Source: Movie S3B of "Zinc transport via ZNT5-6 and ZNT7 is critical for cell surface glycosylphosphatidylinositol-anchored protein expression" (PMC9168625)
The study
The authors disrupt the genes for the zinc transporters ZNT5 and ZNT7, which supply zinc to the early secretory pathway, in human cell lines and in medaka fish (Oryzias latipes), and test what this does to proteins held on the cell surface by a GPI anchor. Zebrafish mutants in GPI-anchor genes were already known to have altered touch responses, so the medaka were tested for touch too.

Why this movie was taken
It is one of a set comparing genotypes. This larva is heterozygous for the Znt5 mutation and homozygous for the Znt7 mutation (Znt5+/-;Znt7-/-); the paper's pictured larvae are 7 to 8 days postfertilization. The B movies show the larva being touched with a fine needle; the A movies show larvae without the touch. Single panel, pale larva on a dark background; no fluorescent marker is described for this movie. No clock or scale bar is printed; frame interval and scale are not stated. Many frames are repeats (about 82 distinct of 290).

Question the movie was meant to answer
What, if anything, does a larva of this genotype do when touched with the needle?

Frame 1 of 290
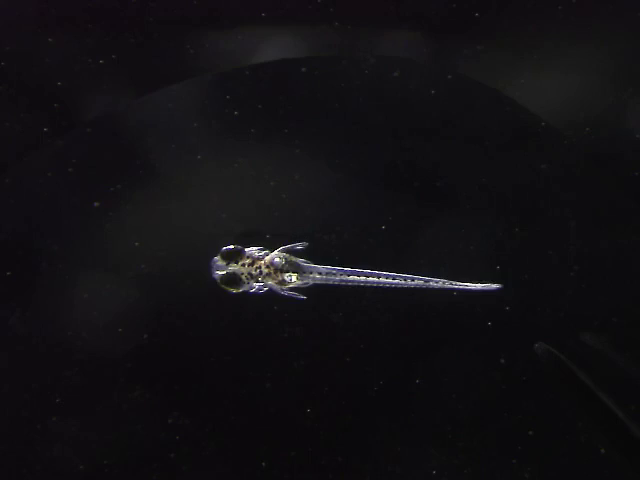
This medaka larva is a complete touch-to-swim circuit, and the experiment is about to test it from skin to muscle. In fish larvae generally, touch excites sensory endings in the skin: trigeminal neurons serve the head, and Rohon-Beard or dorsal root ganglion neurons serve the trunk and tail. Their signals reach spinal interneurons and hindbrain reticulospinal cells such as the Mauthner neurons. These drive motor neurons on one side while inhibiting the other, so the trunk muscle bends the body sharply and then beats the tail to escape.

ZNT5 (working with ZNT6) and ZNT7 supply zinc to the early secretory pathway, where GPI-anchored proteins are made and processed. This larva lacks intact Znt7 but keeps one normal Znt5 allele, so the test is whether that single copy sustains enough of the pathway for touch to work.

The larva is now in a resting posture, seen from above, with its trunk and tail nearly straight, both pectoral fins spread and its back upward, suggesting that balance is intact. The eyes are darkly pigmented, and pigment cells dot the head and dorsal midline, so gross development looks advanced. A faint shaft beyond the tail, probably the needle, is not touching it. One frame cannot show whether the larva is moving.

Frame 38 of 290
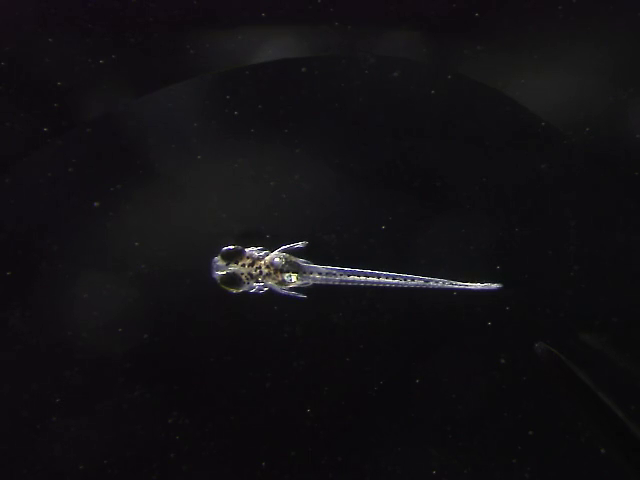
The larva is hovering rather than lying inert: its pectoral fins keep stroking while its trunk and tail stay straight and its body holds station. The left fin swings out and folds back again and again, reversing at almost every new image. Until about frame 35 the right fin does the opposite, outward as the left folds in. By the current frame the left has opened once more while the right stays spread, so the opposition is not strict. This refines my earlier "resting posture": the axial muscles are quiet, but the fins are active.

Fin motor neurons and the small abductor and adductor muscles must therefore be working without needle contact. Zebrafish larvae can also beat their fins in alternation without the body axis, and their strokes mix water along the skin (PMC4097112). Here they probably trim position and balance as well. A fin that reverses at nearly every image may be beating faster than the recording can follow, so no beat rate can be read.

The needle has not moved or touched the larva, so the still trunk is a pre-stimulus baseline, not a failed touch response. A later lack of escape could not be blamed on general paralysis.

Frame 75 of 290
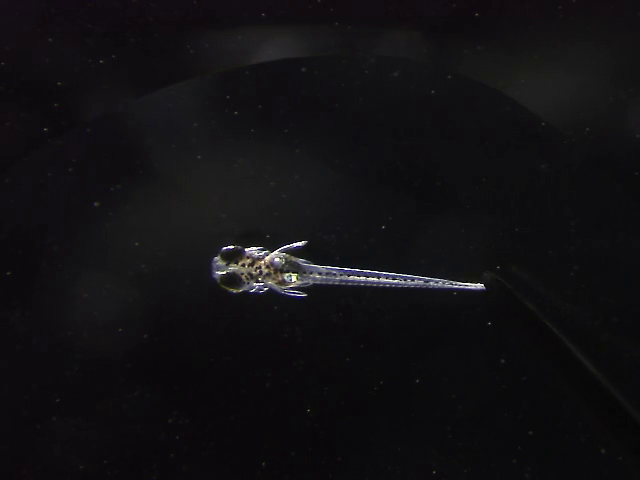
The larva has now met the needle at the end of its tail, or come within a hair of it, and its escape circuit has not visibly fired. The needle comes from behind and from the larva's left. By about frame 70 its tip overlaps the tail fin and the last 5% of the body length drops from view, and it is still there in the current frame. The rest of the tail has not shifted at all, so the fin is more likely hidden by the needle than bent by it, and contact is likely but not proven. The shortening is not a muscle contraction, since the head and trunk hold their place and no bend travels along the body.

If the fin skin is being touched, its sensory endings should be excited now. Escape in fish larvae generally starts within milliseconds to tens of milliseconds, but without a frame interval I cannot say whether this is a delay, a weak stimulus or a missing response.

The left pectoral fin keeps stroking while the right stays spread with little change. As the needle closes in, from about frame 63, the left fin's swings become smaller and it stays mostly open. That could be an early reaction to the needle, but strokes falling between images could give the same impression.

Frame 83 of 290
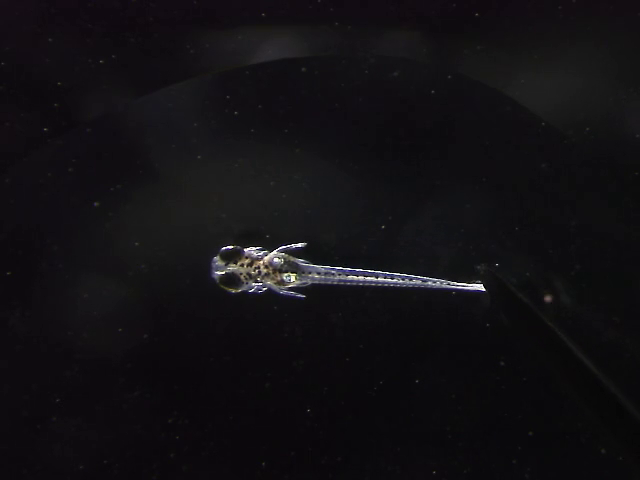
The needle has now pushed the tail, and the larva still has not launched an escape. As the tip moves across the tail from left to right, the straight body is tipped about its middle: by about frame 78 the tail has shifted right and the head slightly left, a pivot of under 1 degree, and by the current frame it has swung back. A stiff body turned from its tail end fits an outside push better than a muscle contraction, which would bend it. In the current frame the end of the tail also forms a broader wedge beside the needle. The caudal fin is a vertical blade that looks thin from above, so it has probably been tilted or twisted. This strengthens the case for contact, although water pushed ahead of the tip could also do it.

No C-shaped bend or tail beat follows, though a small local twitch cannot be excluded. Sensory endings there may be firing too weakly to recruit the escape circuit, or transmission may be impaired; this stimulus cannot separate those. The pectoral fins are nearly still, shifting far less between images than during hovering, which may be a brief pause in fin drive or a gap in the sampling.

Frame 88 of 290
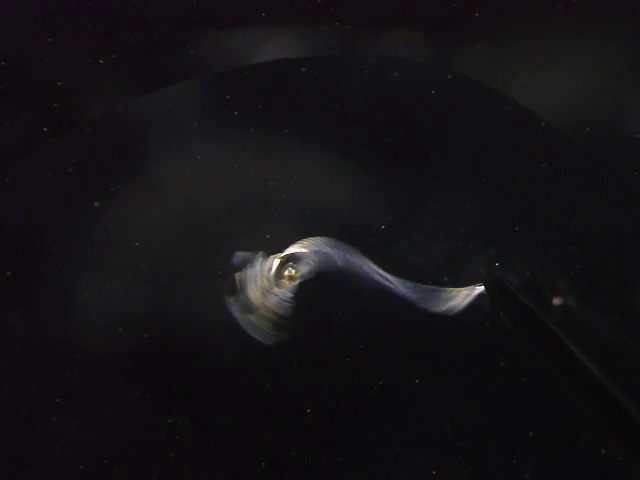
The larva's escape circuit has now fired. Its head has swung sharply to its left while the tail tip is still beside the needle. The body is thrown into an S: the anterior trunk is concave to the left and the tail to the right, which implies strong left axial contraction in front and probably right-sided contraction behind. The head is smeared into a fan of arcs, so the turn is far faster than the earlier fin strokes.

In zebrafish larvae, tail touch can evoke such S-starts, and Mauthner cells are known to help start them (PMC8640457), with spinal circuits driving opposite sides at different levels. Here the blur may merge successive phases. The tail tip has hardly moved from where it met the needle, so water drag or the needle itself could also shape the tail's curve.

This weakens my earlier suggestion of impaired transmission. The push before it was slight, tipping the body by less than a degree, so the quiet period may mean only that the touch had not yet reached threshold. The larva can evidently generate a vigorous startle without intact Znt7, consistent with its one normal Znt5 allele sufficing, though its strength needs comparison with other genotypes.

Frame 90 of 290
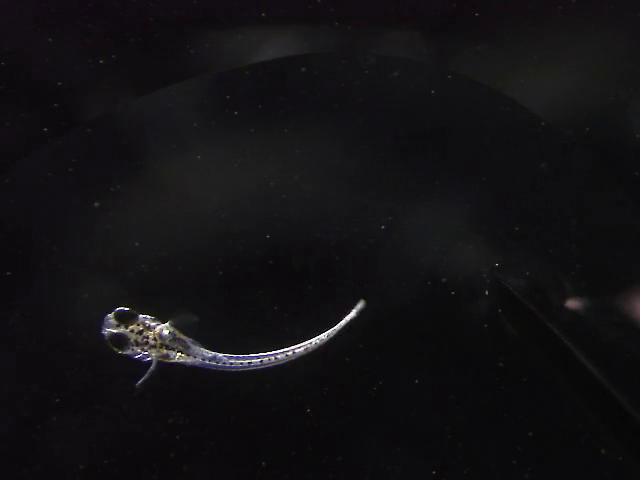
The larva has turned its startle into a real escape, driving itself forward and to its left by about two-fifths of its body length and clear of the needle. Its anterior trunk was concave to the left; the trunk and tail now form one smooth curve concave to the right, so the axial bend has switched sides. Right-sided muscle has probably shortened while the left relaxed, as expected when crossed spinal inhibition hands activity between sides, though passive recoil may contribute. The head now points almost 20 degrees to the right of its original heading, so the counter-bend has more than cancelled the leftward swing. In zebrafish startles, too, a strong counter-bend follows the first bend and undoes part of its turn (PMC3281131).

The body is now sharply resolved, suggesting slower motion, perhaps at a bend reversal or early in a glide. The left pectoral fin projects forward and outward while the right trails near the flank, which could brake or steer. Touch therefore leads to coordinated propulsion, not just a twitch, in this genotype; too few images show how many tail beats produced it.

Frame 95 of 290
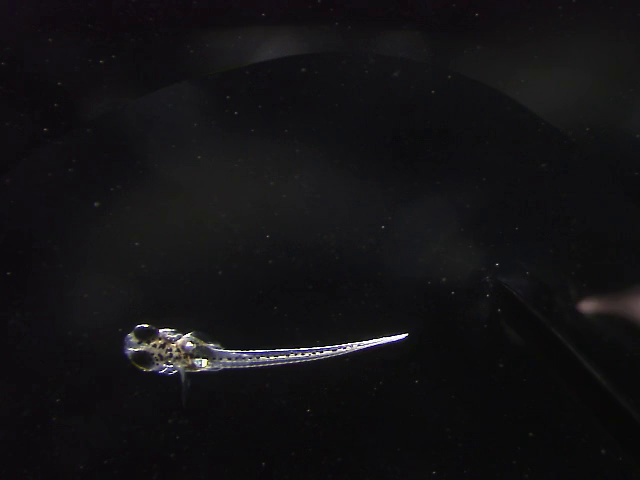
The larva has ended its escape after a short burst: its axial muscles are relaxing, and the trunk and tail have nearly straightened, leaving only a slight bend to the right toward the tail tip. Right-sided motor drive has probably fallen away, letting elastic tissue and perhaps some left-sided contraction unbend the body. No opposite bend is visible, so there is no evidence here of sustained swimming, although beats between the sampled frames could be missed.

The larva has also slipped backward by under a tenth of its length, while its head has rotated slightly left. This argues against my earlier suggestion of an early forward glide. Active pectoral braking or backing is a plausible cause: the left fin has moved from pointing forward to standing straight out from the body. Water displaced by the straightening tail could also contribute. The needle stays well clear, so the slip is not a second push. Stopping soon after the escape need not mean weakness; larval escapes are often brief.

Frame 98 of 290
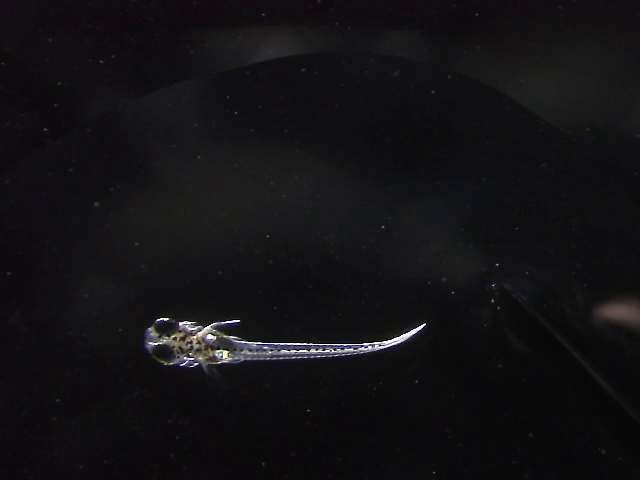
The larva is still backing up after its escape, and its axial muscles have not fallen fully quiet. It has slipped tail-first by roughly another 7% of its body length, with the head shifting slightly to its right. A repeat of the earlier slip fits active backing or braking by the pectoral fins better than a single recoil.

The right fin has opened from the flank and now shows edge-on, while the left has swept back from straight out, so the fins again move in opposition. Abduction of the right fin could push the body backward, but I cannot resolve full strokes.

The trunk is straighter, yet the tail tip curls more to the right. I therefore overstated the relaxation last time: the bend has shifted tailward, perhaps as a last wave of right-sided activity. Water resisting a flexible tail moving backward could also produce it. The needle is not touching the tail, so this is not direct restimulation.

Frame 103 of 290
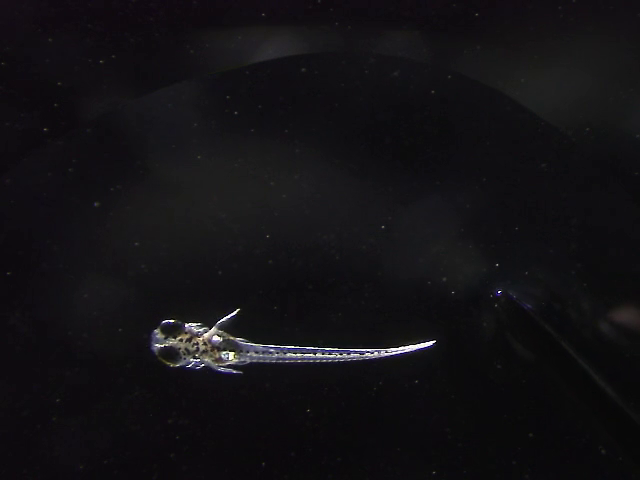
The larva is coming to rest after its escape, returning from axial swimming to the fin-driven hovering it showed before contact. The curl at the tail tip has largely unwound, leaving the trunk and tail almost straight with a shallow rightward bend. The backward slip has shrunk to about 2% of body length, compared with roughly 7% in the previous interval.

Right-sided axial drive has probably faded, letting elastic tissue straighten the tail. Weaker drag as backing slows would also relax it, so muscle and water remain hard to separate. No new bend to the left appears, so another tail beat is not evident.

The pectoral fins remain active: the right has opened farther from the flank while the left has folded back alongside the body. This opposition probably trims posture and brakes the remaining drift. The needle has drawn away slightly, so the larva is settling without renewed touch, and the fin motor system still works after the startle.

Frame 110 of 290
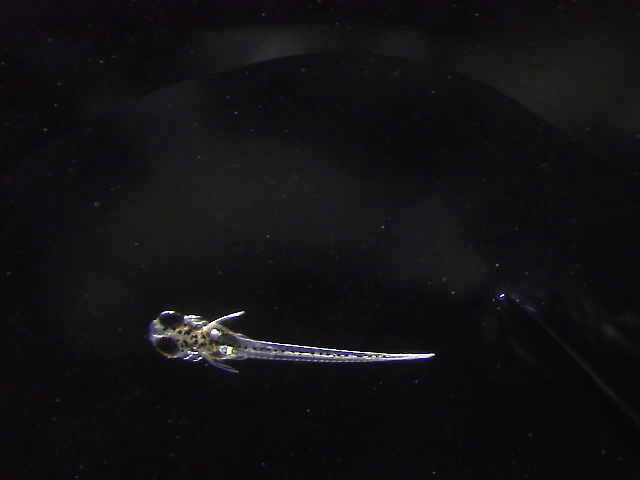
The larva has almost finished straightening and has stopped backing up, so the escape's axial phase appears nearly over and its posture again resembles the hovering before contact. The curl at the tail tip unwinds progressively until the trunk and tail are almost straight, with a few degrees of rightward bend left and no overshoot to the left. That favours fading right-sided muscle drive with elastic and water damping over a new left-sided tail beat. The snout has stopped slipping tailward and even edged slightly forward.

The whole body also pivots slightly to its right, the head and tail shifting in opposite directions. A straightening tail alone would tend to turn the head the other way, so fin forces or residual water flow probably contribute. The pectoral fins have reversed direction: the right folds back while the left opens from the flank, showing that fin motor output continues. The needle remains clear, so this larva is stabilising itself after one touch-evoked burst rather than responding to a second stimulus.

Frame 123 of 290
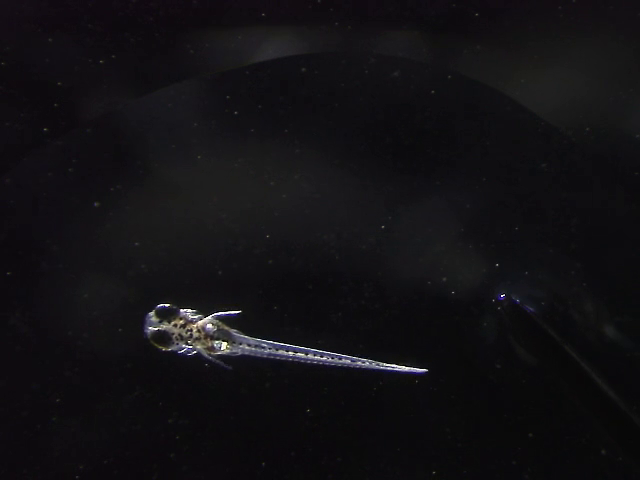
The larva is steering with its pectoral fins while its axial muscles stay quiet, a return to the fin-driven hovering seen before contact. Its head drifts right and its tail swings left, turning the whole body by about 4 to 5 degrees, and it creeps forward by about 2% of its length. The shallow rightward bend left at the tail tip disappears early, which completes the straightening after the escape. The turn then continues with the body straight, so tail unbending cannot explain all of it.

The right fin swings outward and then folds back, while the left folds in and partly reopens. This supports alternating drive from fin motor circuits, as in hovering before contact. Drag on the opened right fin would tend to turn the larva right, and its backsweep could add forward thrust, though residual water flow may contribute. The needle stays still and clear, so nothing here suggests a second touch response or lasting motor impairment.

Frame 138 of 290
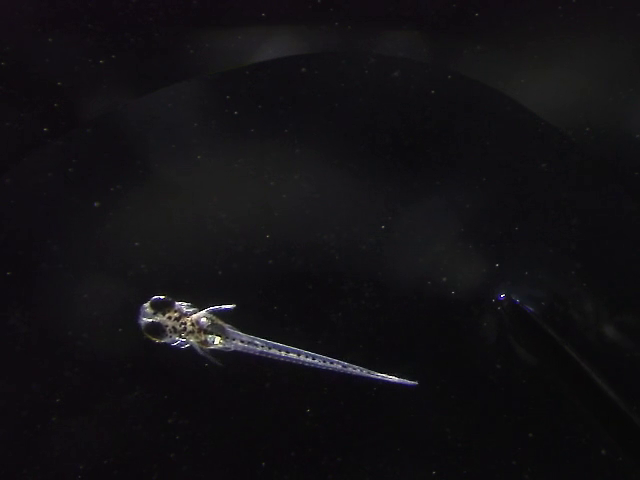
The larva is still steering with its pectoral fins while its axial muscles stay quiet. It pivots about another 4 to 5 degrees to its right and creeps forward by roughly 2 to 3% of its length, with the trunk and tail straight and no bend travelling along them. The turn has not clearly slowed since the previous interval, which favours continuing fin forces over leftover momentum from the escape, although a slow water current remains possible.

The right fin swings outward twice and folds back twice. On the larger outward swing the left fin is tucked against the flank, and it reopens as the right returns, so alternating motor output again fits. The right fin also shows more of its face when outward and turns edge-on when folded back, probably because its muscles twist the blade during the stroke as well as sweep it. Such feathering could give the small forward thrust, while unequal drag between sides could produce the turn.

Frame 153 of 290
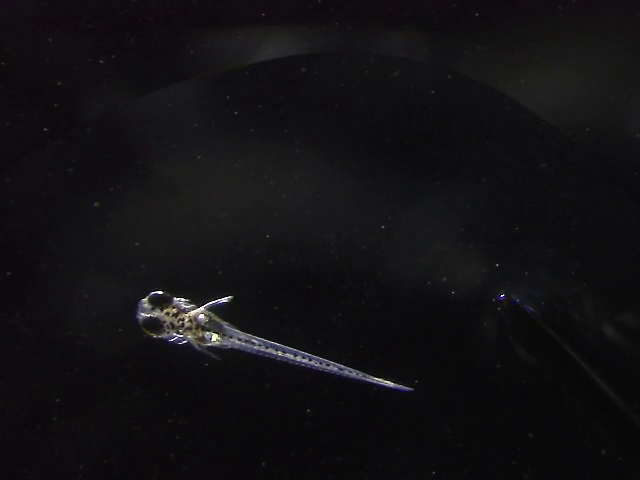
The larva's turn is winding down as its fin strokes become smaller, while its axial muscles remain quiet. It pivots only about 2 to 3 degrees farther to its right, roughly half the previous turn over the same number of frames, and creeps forward by about 1% of its length with its body straight.

For most of this interval the right fin stays swept back and curved; late on, it opens by about 10 degrees and straightens, probably as abductor muscle moves it and the load on its flexible blade changes. The left fin stays folded back with little change, so this is not a clear alternating stroke.

Much of the rotation precedes the right fin's opening, so that movement cannot have caused it. This weakens my earlier preference for continuing fin forces: residual rotation or a slow current now seems as plausible, though unsampled strokes remain possible. The needle stays still and clear, so this quiet period is not a failed response to another touch.

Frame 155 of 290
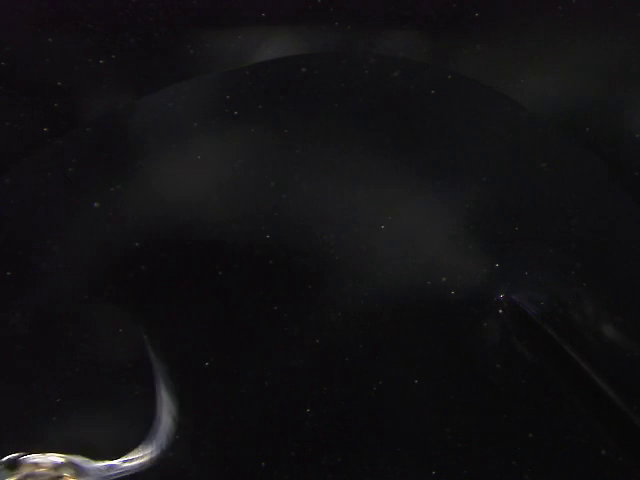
The larva has switched abruptly from fin-driven hovering to a powerful axial swim, with no visible new touch. From one distinct image to the next it travels about two-thirds of its body length forward and to its left, so the start of the burst fell between images. The trunk, straight a moment ago, curls strongly to the right through the tail, and the blurred tail shows that it is still sweeping fast. Right-sided trunk muscle has probably contracted forcefully while the left was inhibited. The path to the left hints at an earlier leftward bend, but none was captured.

The needle is still and well clear, so direct contact is unlikely. This may be a spontaneous bout or a response to water movement, vibration or something seen. In the paper's untouched movie of the same genotype the larva also makes sudden axial bursts, which favours a spontaneous bout. Heightened arousal after the earlier touch could contribute, but that is a guess. The burst should not be scored as a second touch response. It does show that this larva's spinal circuits and muscle can repeat vigorous propulsion, so the preceding quiet was a pause rather than exhaustion.

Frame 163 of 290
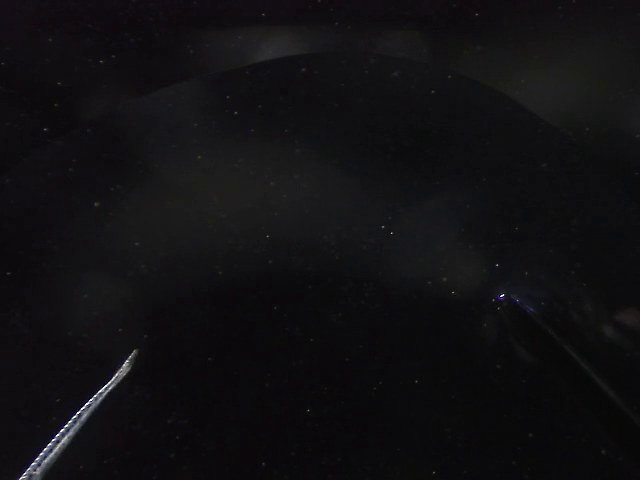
The larva has ended its second axial burst as briefly as the first, and its tail is relaxing back toward straight. The strong rightward curl of the trunk and tail first shrinks to a bend near the tail tip, while the head and trunk pass out of view. The tip then swings to the left until only a few degrees of rightward bend remain. The swing does not overshoot, so fading right-sided drive with elastic recoil explains it at least as well as a new left-sided contraction. The earlier touch-evoked escape unwound in the same way, with the last bend at the tail tip.

The tail axis lies about 65 degrees to the left of the body's heading before the burst, so the body has probably turned left, consistent with the leftward path noted before, but the trunk's shape is hidden. The tail's base has almost stopped moving, which means the larva has paused rather than fled continuously. Whether fin-driven hovering has resumed cannot be judged. The needle remains distant, so this still does not count as a touch response.

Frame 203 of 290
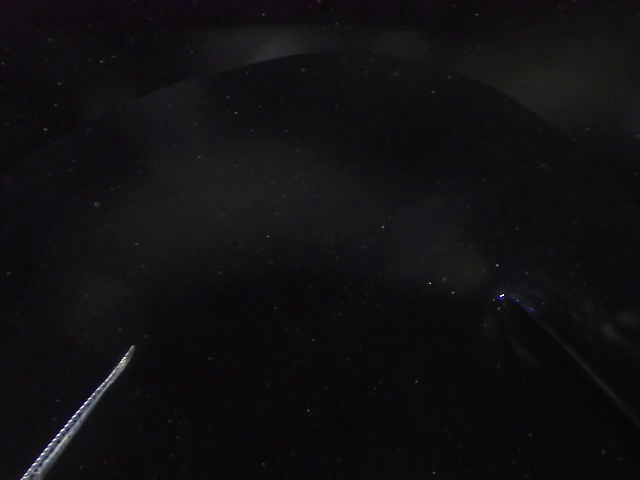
The larva is holding station after its second burst, with its axial muscles essentially quiet. The slight rightward bend left near the tail tip fades early in the interval, as expected when the last muscle tension dies away and elastic tissue straightens the tail. The visible tail then stays straight and almost motionless, with only a tiny drift of the tip and no travelling wave.

This supports brief swimming bouts separated by pauses, now seen after both the touch-evoked and the apparently spontaneous burst. The near-fixed position suggests that little momentum remains. In the earlier pauses the pectoral fins were trimming the body, and they probably are again, but the head and fins are out of view. The needle stays distant, so this stillness is another untouched pause, neither a failed touch response nor evidence of fatigue.

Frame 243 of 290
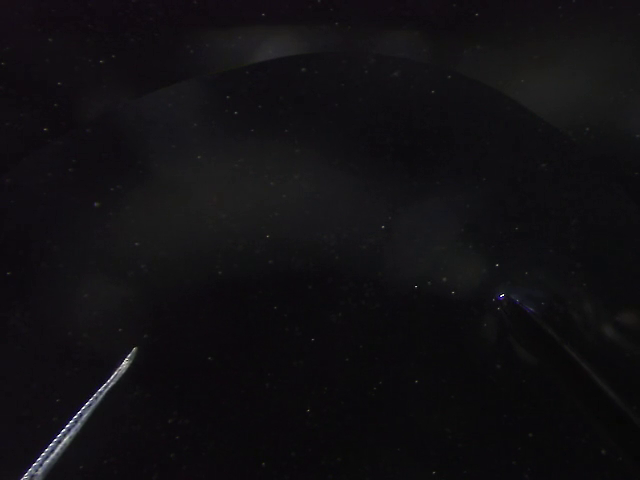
The larva keeps holding station, with its axial muscles quiet and no tail beat or travelling bend visible. Its tail stays straight, and the tip creeps only slightly to the left, far too slowly for a muscle-driven swim stroke. Fin trimming or a weak water current could explain this, but the head and fins remain out of view.

This pause has now lasted more frames than the one between the touch-evoked escape and the second burst. If the touch did raise arousal, as I guessed earlier, that effect has probably faded, though intervals between spontaneous bouts vary naturally in fish larvae and one pause cannot settle it. The needle stays far away, so the continued stillness is untouched rest and says nothing more about touch sensitivity in this genotype.

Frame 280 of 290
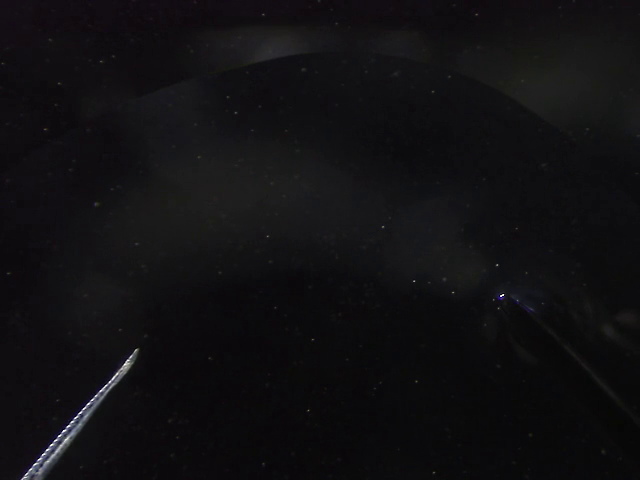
The larva has not visibly changed: it is still holding station with its axial muscles quiet. Its tail stays straight, with no bend, beat or travelling wave, and the tip shifts too little to count as movement. Staying so still in open water probably means that little momentum or current is acting on it, or that the pectoral fins are cancelling small drifts, but the head and fins remain out of view.

The needle is also still and far from the tail, so this lengthening pause adds no second test of touch. The evidence for touch sensitivity in this larva remains the single escape launched beside the needle. It is consistent with one normal Znt5 allele sustaining enough of the sensory and motor pathway without intact Znt7, but only comparison with the other genotypes can show whether that response was normal in threshold or strength.

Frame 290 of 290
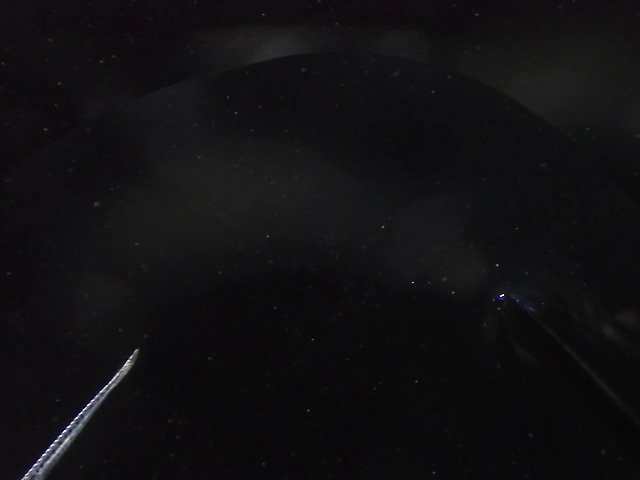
The larva has not visibly changed: its tail is still straight and fixed in place, so the axial muscles stay quiet through the end of the recording. The head and fins remain out of view, and the needle is still well away from the tail, so this is untouched rest.

The movie therefore answers its question with one trial. This Znt5+/-;Znt7-/- larva answered a stimulus at the tail with a fast body bend and a short forward escape, so sensory input from the tail evidently reached the spinal and hindbrain motor circuits and the trunk muscle. Touch on the head, which trigeminal neurons would serve, was not tested. The later burst came without visible contact, so a chance spontaneous bout beside the needle cannot be fully excluded, although its onset there makes touch the likelier trigger.

